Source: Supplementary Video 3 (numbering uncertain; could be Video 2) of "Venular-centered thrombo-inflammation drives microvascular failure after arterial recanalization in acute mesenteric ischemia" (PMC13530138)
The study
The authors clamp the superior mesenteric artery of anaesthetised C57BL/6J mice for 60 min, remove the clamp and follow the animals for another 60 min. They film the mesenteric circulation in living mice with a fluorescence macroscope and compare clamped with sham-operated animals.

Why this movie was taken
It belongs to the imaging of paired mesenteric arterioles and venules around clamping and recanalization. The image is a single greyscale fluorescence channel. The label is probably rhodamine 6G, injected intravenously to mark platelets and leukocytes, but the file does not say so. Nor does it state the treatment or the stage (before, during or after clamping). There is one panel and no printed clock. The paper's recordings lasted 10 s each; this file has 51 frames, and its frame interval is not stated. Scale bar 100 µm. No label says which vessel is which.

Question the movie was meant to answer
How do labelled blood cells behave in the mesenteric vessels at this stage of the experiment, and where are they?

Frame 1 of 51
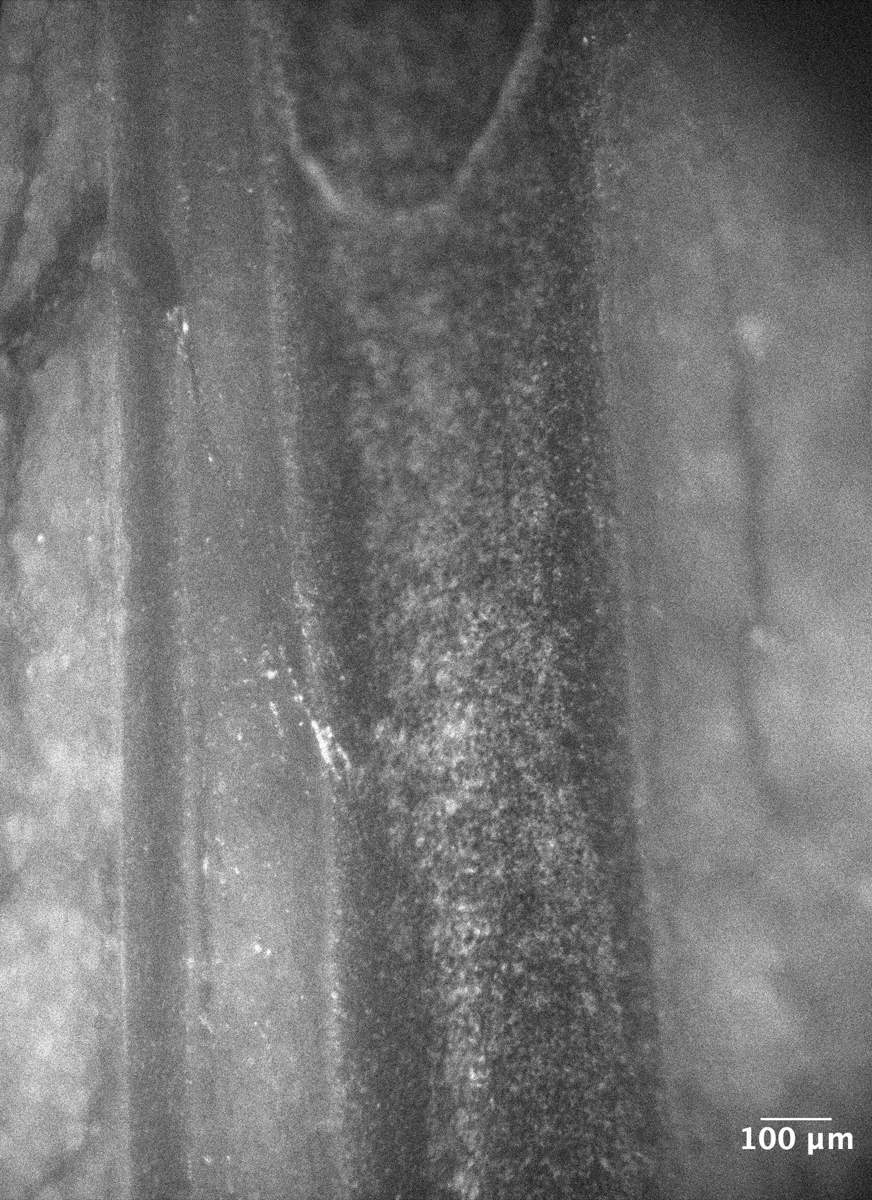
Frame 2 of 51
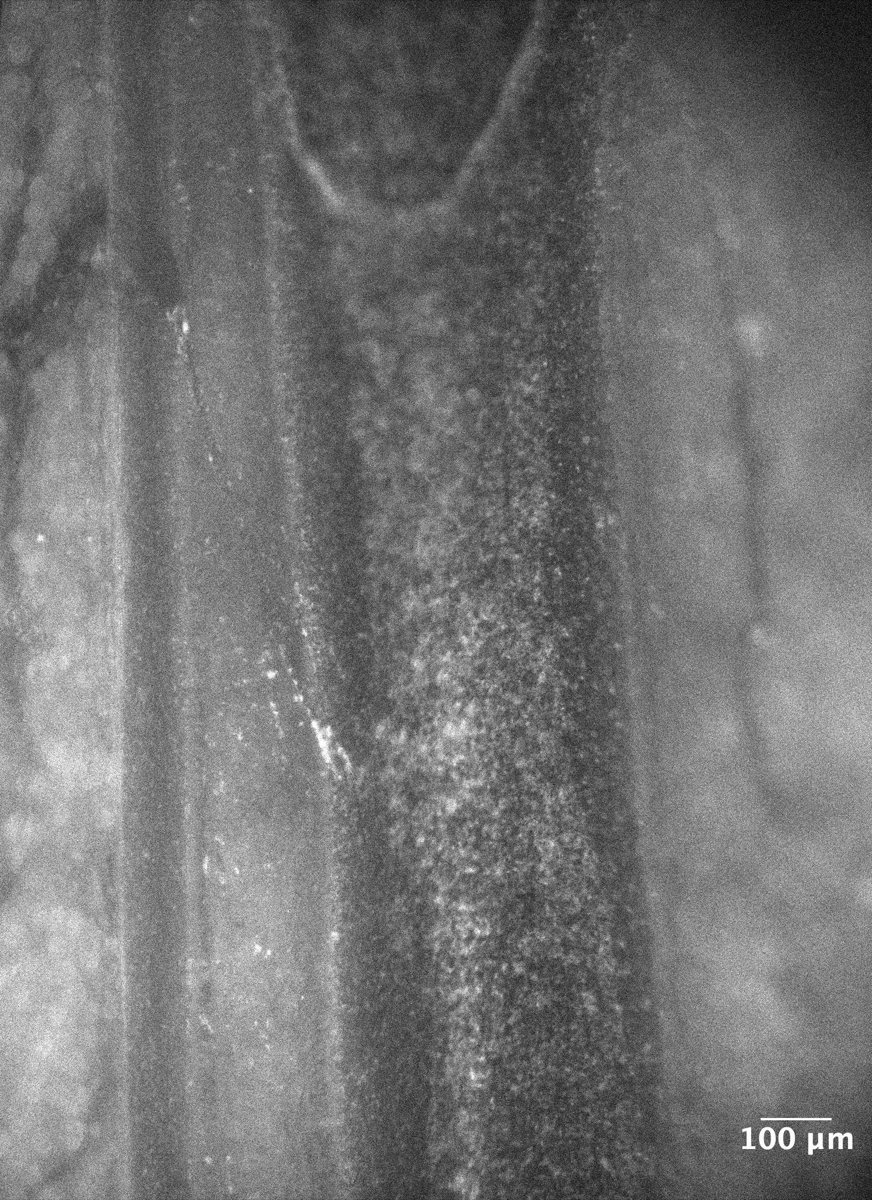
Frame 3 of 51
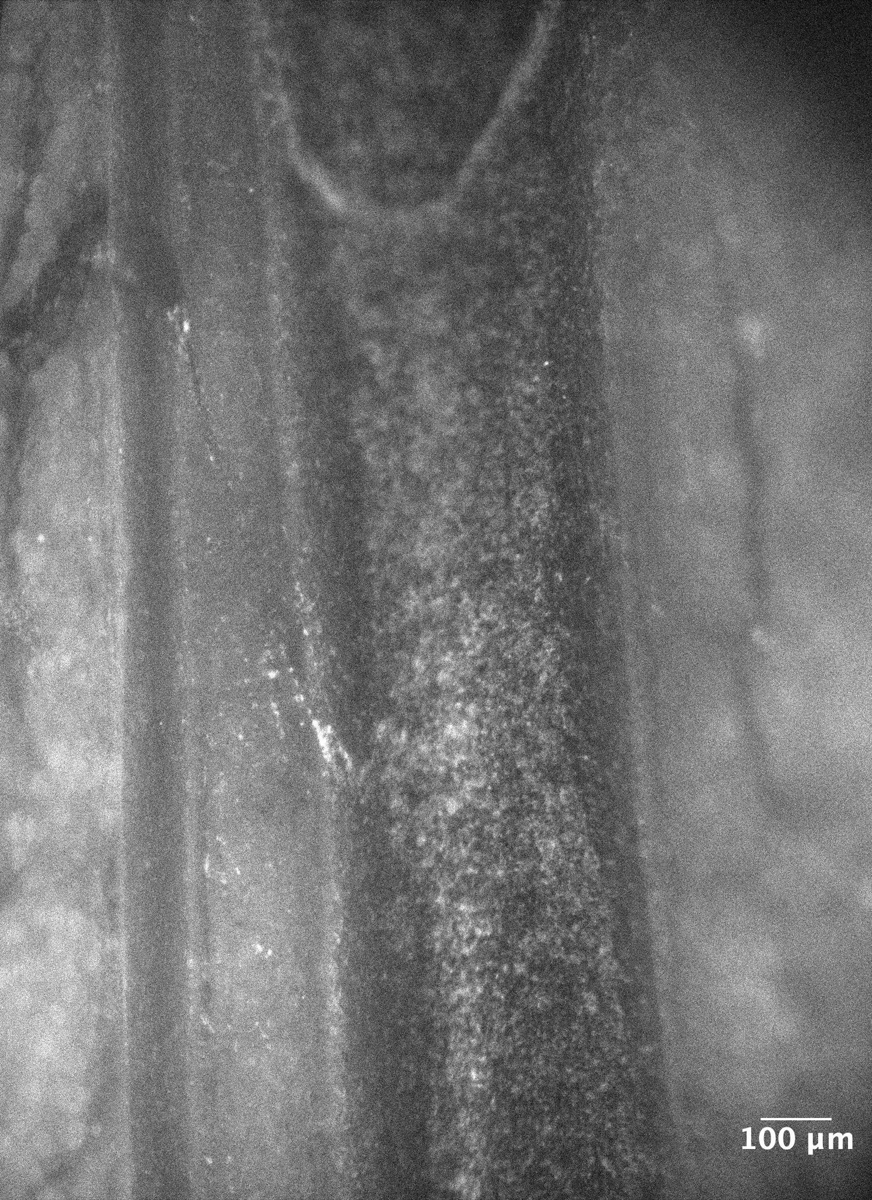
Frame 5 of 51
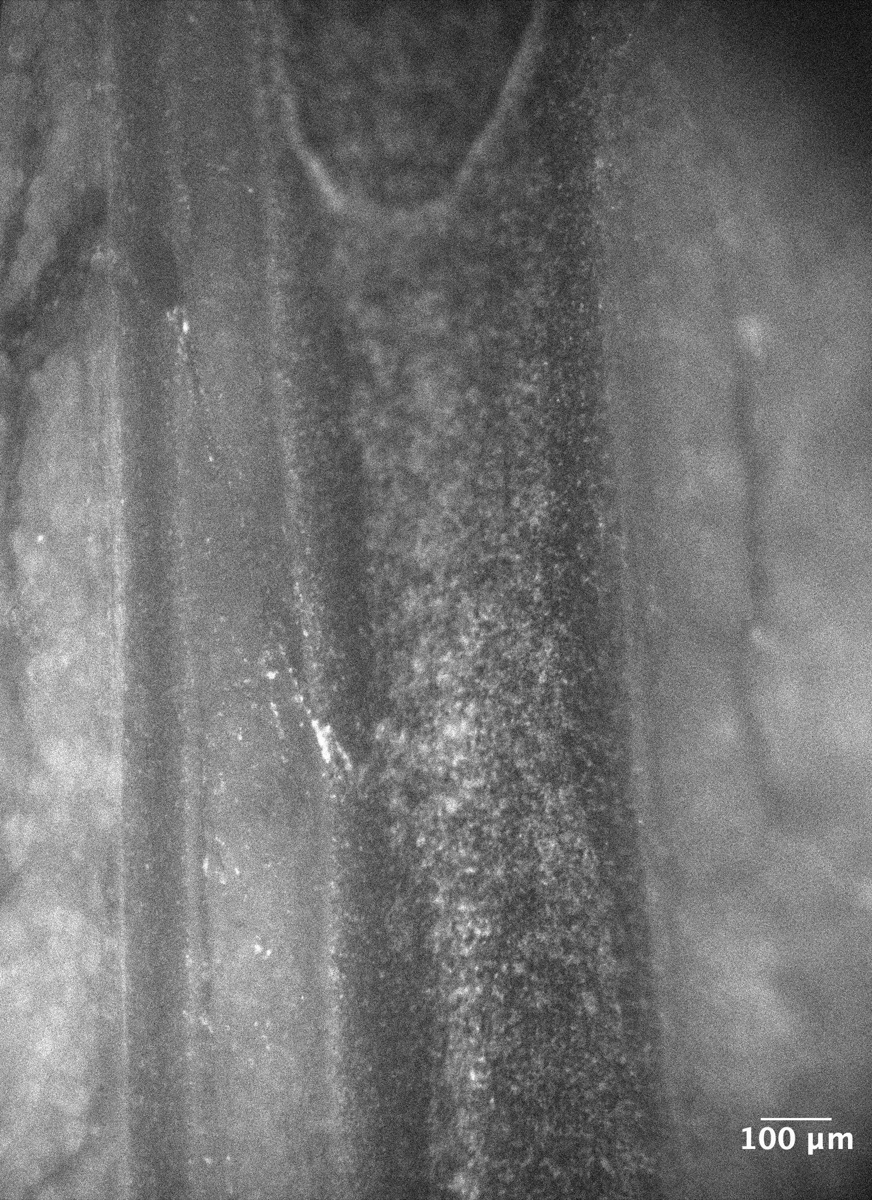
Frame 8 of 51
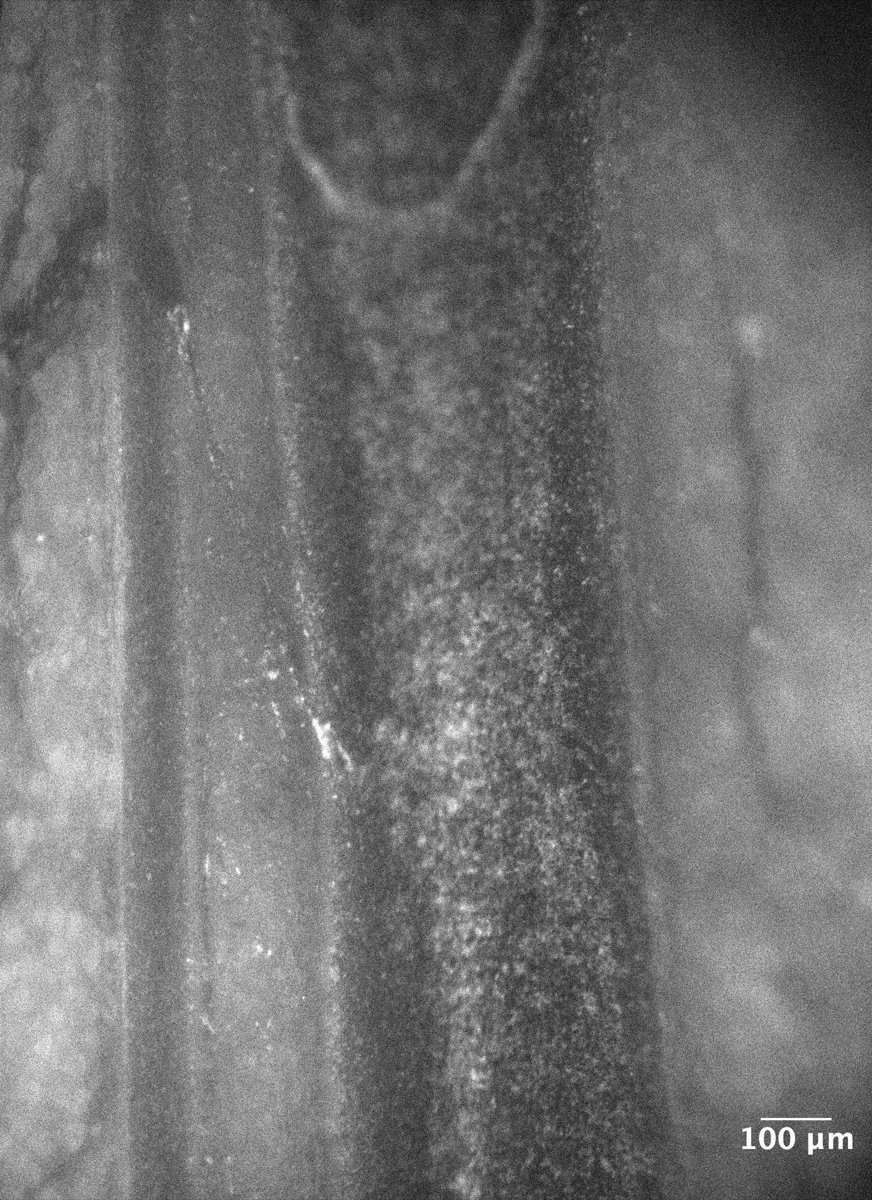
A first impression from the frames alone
Vein blood behaves as a nearly stagnant column that oscillates on a regular jolt, recoil, rest and drift-back cycle. Seen: grains on both margins move in step. Their pattern is lost near frames 3, 14, 23, 34 and 44, each time with an outward swing of the crotch arm. The blood then slides toward the crotch and slows over several frames, rests, and drifts slowly back. The cycle is asymmetric, with an abrupt push and a gradual recoil. Known: venous return normally carries cells through such a field and does not bring the same cells back. Inference: the blood sits in a compliant segment with little through-flow, and breathing pumps it. If this belongs to the clamped or early reopened stage, the oscillation would be a simple live readout of failed venous drainage. Treatment and stage are not stated.

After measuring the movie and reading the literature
Trapped vein blood rocks with tissue jolts
In one mesenteric vein, filmed most likely while the gut artery was clamped, the cells along both edges were jerked backwards at all five small jolts of the surrounding tissue and then slid forward again with little net travel; breathing is the likely but untested cause.

What could not be tested comes first: there is no breathing, ECG or pressure trace, no clock, and only one movie of this state. The cause of the rocking is inferred.

The rocking itself is seen. At all five events (frames 3, 14, 23, 34, 44) the bright cells at the vein's edges step away from the crotch, measured on at least one margin, and spring back in the next frame wherever that step could be measured. In all five, on both margins, they then slide towards the crotch. The grain pattern is found again 8-23 frames later in 49 of 568 pairs on the right and 34 of 568 on the left, against none with flipped frames or in static tissue. Net travel is only about 18-52 µm over the movie, a rough sum across blurred jolts.

Three results narrow the first reader's claim. The slow drift back is clear in only three of five cycles, so the cycle is not fully regular. Most long-lag pairs do not match. And the central texture hardly moves, so what is shown is a mobile layer at the margins, not a whole column.

The motion is not camera shake: walls move about a pixel, cells several to twenty. But the surrounding tissue twitches at the same five frames, in the left tissue five of five and in the right four of five. If 51 frames span ten seconds, that is about 29 per minute, which fits breathing under isoflurane better than a mouse pulse; aliasing of a steady pulse is not excluded.

The video list makes this most likely SMAO during ischemia. In the reperfusion movie, five of six tissue jolts bring a short backward step even against fixed cells. In one sham, 0 of 88 measurable vein steps ran backward, but only two of its three jolts could be measured; the other sham could not be tested at its jolt. Missing arterial inflow is enough to explain a vein so easily rocked. Failed venous drainage is not needed and cannot be separated here.

The paper already states the core: trapped cells 'moved passively back and forth with the arterial pulse' during ischemia. None of its seven supplements plots the motion. The only addition is the timing to whole-tissue jolts, which points to breathing rather than the pulse. Searches of open papers found no close match, but the index is narrow and the physiology is ordinary. Real, modest, and in substance already reported.

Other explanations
1) Arterial pulse, as the authors state. For: it can reach a clamped bed. Against: events come every 9-11 frames, far below a mouse heart rate (established knowledge), with whole-tissue jolts; in MOESM11 jolts come every 8 frames. A stroboscopic alias at about 5 frames/s is not excluded but needs a very steady heart rate. 0.15.
2) Gut peristalsis, vessel contraction or handling. Against: sharp one-frame jolts over the whole field. 0.07.
3) Camera or tissue motion artefact. Against: walls move about 1 px or less in this movie while cells move several to 20 px and keep moving afterwards; static tissue gives 0 of 568 matches. In MOESM11 tissue jolts reach 5 px vertically (frame 25) and 9 px sideways, so the registered values of a check could have been biased; against fixed cells 5 of 6 reversals remain, some only +1 to +2 px. 0.03.
4) Focus change at the jolt. Probably adds to the correlation loss in that frame; cannot make the slide.
5) Spliced or repeated frames. Frame differences never approach zero. 0.02.
6) As the cause of low flow, a blocked outflow rather than missing inflow: not separable here. About 0.15.

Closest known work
Nearest opened: PMC13530138, the source itself. Same: trapped cells move back and forth during ischemia. Differs: it names the arterial pulse, gives no cycle, amplitude or net travel. Left as new: timing to whole-tissue jolts (5 of 5 here, 5 of 6 brief reversals in MOESM11) and the cycle shape.
PMC8401286 (opened, only around flow words): mesenteric ischemia-reperfusion and leukocyte adhesion; those words found no back-and-forth motion.
PMC3750825 (opened around 'venul', 'back'): higher central venous pressure goes with poorer sublingual flow in sepsis; no breathing cycle found there.
PMC7432940 and PMC5622169 (not opened, openings only): intestinal ischemia-reperfusion adhesion; slow flow oscillations in rat pial vessels.
Eight searches, open papers' titles and abstracts only, gave no mesenteric study of breath-locked reversal.

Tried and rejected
Unsmoothed registration of right tissue locked at zero shift, probably fixed camera pattern; replaced. First multi-lag run returned nothing; redone. Registered MOESM11 steps could carry registration error at jolts; repeated on raw frames against fixed cells, where fixed structure lowers the apparent forward stream, so no through-flow speed is claimed. A looser long-lag count of 59 right and 35 left was replaced by 49 and 34 with controls. Arterial grains too sparse to correlate. Block map unreadable, not used. Sham core flow: no reliable peak, a limit of the method; sham jolt at frame 38 did not pass the stricter jolt threshold. Drainage direction relative to the crotch is unsettled, as no arrow is visible.

